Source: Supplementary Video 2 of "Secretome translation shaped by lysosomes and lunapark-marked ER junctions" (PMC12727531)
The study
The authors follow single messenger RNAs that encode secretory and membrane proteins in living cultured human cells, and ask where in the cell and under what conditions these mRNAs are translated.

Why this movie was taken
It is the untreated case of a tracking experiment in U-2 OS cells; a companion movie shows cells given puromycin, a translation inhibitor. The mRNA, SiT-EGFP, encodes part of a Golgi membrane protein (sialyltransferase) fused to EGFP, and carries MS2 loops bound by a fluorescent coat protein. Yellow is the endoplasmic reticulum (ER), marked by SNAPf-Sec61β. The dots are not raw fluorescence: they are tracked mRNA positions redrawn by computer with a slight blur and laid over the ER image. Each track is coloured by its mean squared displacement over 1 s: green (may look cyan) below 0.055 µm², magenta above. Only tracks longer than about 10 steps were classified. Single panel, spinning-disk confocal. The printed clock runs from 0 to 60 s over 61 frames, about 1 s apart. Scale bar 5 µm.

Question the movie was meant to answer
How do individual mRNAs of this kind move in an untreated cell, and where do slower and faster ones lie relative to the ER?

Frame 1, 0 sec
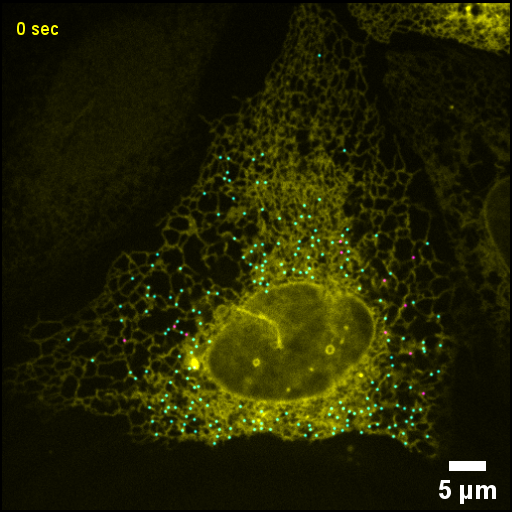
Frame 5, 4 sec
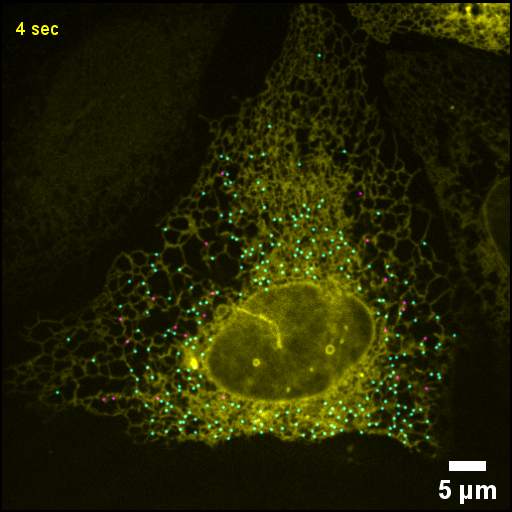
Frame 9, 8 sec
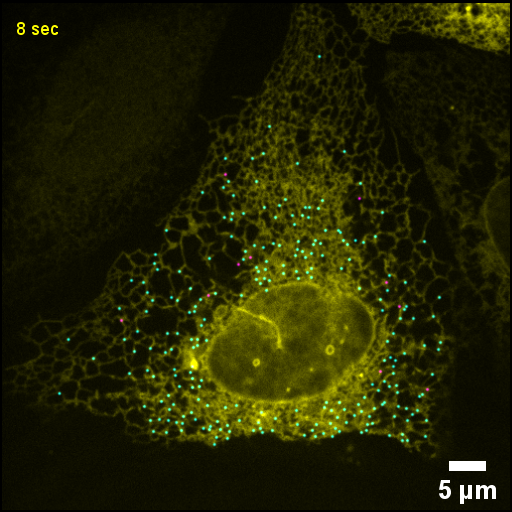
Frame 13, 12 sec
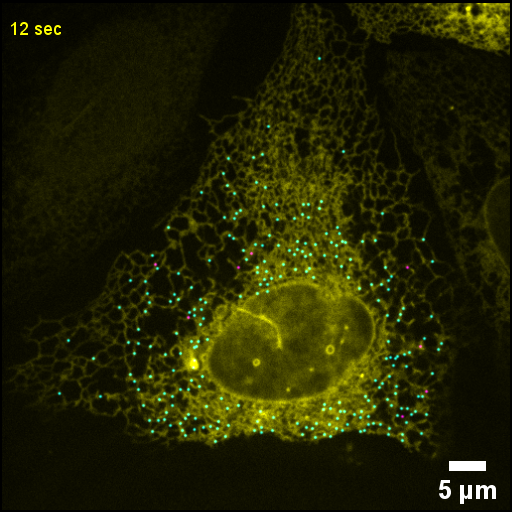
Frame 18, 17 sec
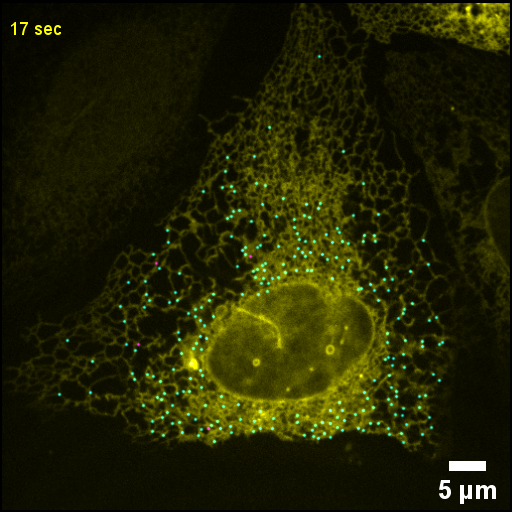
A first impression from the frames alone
A large ER territory is almost empty of this secretory mRNA. Seen: Sec61β marks a continuous, fine-meshed network to the tip, yet it holds only a handful of mRNAs all minute, while the lateral and lower ER at similar or sparser mesh is well populated. So availability of ER or of Sec61β does not set mRNA position. Known: a membrane-tethered mRNA spreads slowly. Inference: mRNAs may be captured soon after export and rarely travel that far, this ER may lack docking capacity or ribosomes, or mRNA may be held near lysosomes or other organelles that promote local translation. The sharpness of the boundary may separate a diffusion-limited gradient from a domain.

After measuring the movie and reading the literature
Secretory mRNA thins out with nuclear distance
In the one cell that could be measured, the far end of the ER holds almost none of the tracked mRNA, but it is also the ER farthest from the nucleus, and at equal distance the other sides of the cell are about as sparse per length of ER, so the empty region looks mostly like the tail of a gradual decline, although two other ways of counting ER leave some extra shortage there.

Limits first. This is one cell and one minute. No other movie opened shows both nucleus and periphery well enough to repeat the test (0 of 2), and two of four ways of normalising for ER went against my reading.

The upper arm does contain a large ER network with very little SiT-EGFP mRNA. Beyond 20 um from the nucleus lies about 11% of the ER length, yet only 3 tracks were found, where a uniform spread would give about 70. The reader was right that having ER does not guarantee having mRNA.

The contrast with well-populated lateral and lower ER mostly disappears once distance is matched. Per ER-mask area, mRNA falls from 47-86 per 100 um2 within 10 um of the nucleus to about 13 at 15-20 um, where the two sides that reach that far nearly agree: upper 12.7, left 14.0. Predicting the upper arm from the other sides gives 199-213 tracks within 20 um; 200 were seen. Extending their decay beyond 20 um predicts 6-8, with a lower limit of 3-4; 3 were seen. A pure step fits the upper arm worse than a smooth decline. Adding a partial drop near 12 um fits equally well, but the other sides fall there too.

Measurements against: per ER junction the upper arm has 56 tracks at 10-20 um where 87 are expected, and per unit Sec61b brightness 56 where 134 are expected. With short tracks the tip count sits at or just below the expected range, and a wider sector shows a deficit at 10-20 um. In the puromycin cell one flank beside the dense ER is nearly empty. So a modest shortage specific to the upper ER remains possible.

Poor focus is unlikely: the tip mesh is as sharp as elsewhere and a one-pixel test blur would show. Missed dim mRNA cannot be excluded, and the tracking favours slow mRNA and masks the nuclear edge.

The cause is untested. The ordinary possibility is capture on ER near the exit point followed by slow spread; re-linked tracks suggest about 0.002 um2/s, needing hours for this decay length.

The paper shows this cell in Fig. 1d. None of its figures plots nuclear distance, and I found no mention in the text read. Declining membrane-protein mRNA with nuclear distance has been measured and modelled in heart cells (PMC8553722). I judge this a new case of a known kind, of low interest until repeated in many cells.

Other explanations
1. A distinct upper ER domain, or one with under-used junctions, on top of the gradient (about 20%). For: deficit per junction (56 v 87) and per brightness (56 v 134); 3 tip tracks against 5-8; exponential plus a 0.4-fold drop near 12 um fits as well as exponential alone; a nearly empty flank in the puromycin cell. Against: no deficit per ER length or mask area; other sides fall at the same distance. No functional marker in this cell.
2. Retention near lysosomes (about 5% as main cause; may contribute). For: the paper reports more SunTag near lysosomes (Fig. 4h) and translating SiT mRNA closer to lysosomes than non-translating, 15 cells (ED Fig. 3g). Against: neither is mRNA density over the cell; no lysosome channel here.
3. Detection loss at the tip (about 5%). Against: ER at least as sharp there; one tip mRNA tracked nearly all minute. Limit: raw mRNA channel not shown; only long tracks are kept, which under-represents fast mRNA, and nuclear-edge signals are masked, so density next to the nucleus is a lower bound.
4. Cell thickness (about 5%). A thinner tip holds less cytoplasm and would steepen the gradient. Not measurable in one plane.

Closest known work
Nearest: PMC8553722 (passages read), cardiac myocytes: sarcolemmal membrane-protein mRNA is most concentrated at the nucleus and declines outward, fitted with a diffusion-advection-degradation model; SR mRNAs do the opposite. Same: distance-from-nucleus decline of membrane-protein mRNA. Different: heart cells, no ER-length normalisation. Left as new: only the ER-normalised, direction-matched profile for one reporter in one live U-2 OS cell.
PMC3695960 (passages read): DIAPH1 mRNA stays on perinuclear ER because it is translated at once on export; once delocalised it is not retargeted. Same: capture near the nucleus. Different: one non-secretory mRNA, no decay profile.
PMC9217131 (passages read): live single-mRNA recruitment to ER for XBP1 and Gaussia; no nuclear-distance profile in the passages read.
PMC3635865 (not opened): RanBP2 potentiates translation of secretory mRNAs; a lead for early capture.

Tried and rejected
Single global exponential from the nuclear edge: poor fit, because the profile is flat or rising over the first 5-7 um, so decay was fitted at 5-20 um; that exponential made the upper part look depleted at 12-25 um, which the bin-by-bin comparison removed up to 20 um per length and area. Gaussian fall: worse than exponential (AIC 2050.7 v 2044.1). Pure step: rejected. Focus loss: rejected for the ER channel by a blur control. Outward drift: none. Frame 61 is brighter on display and was left out of the ER image. Puromycin cell as a nuclear-distance control: not usable. Literature searches for MERFISH (34, 35) and random-walk mRNA models (39) found no closer paper.

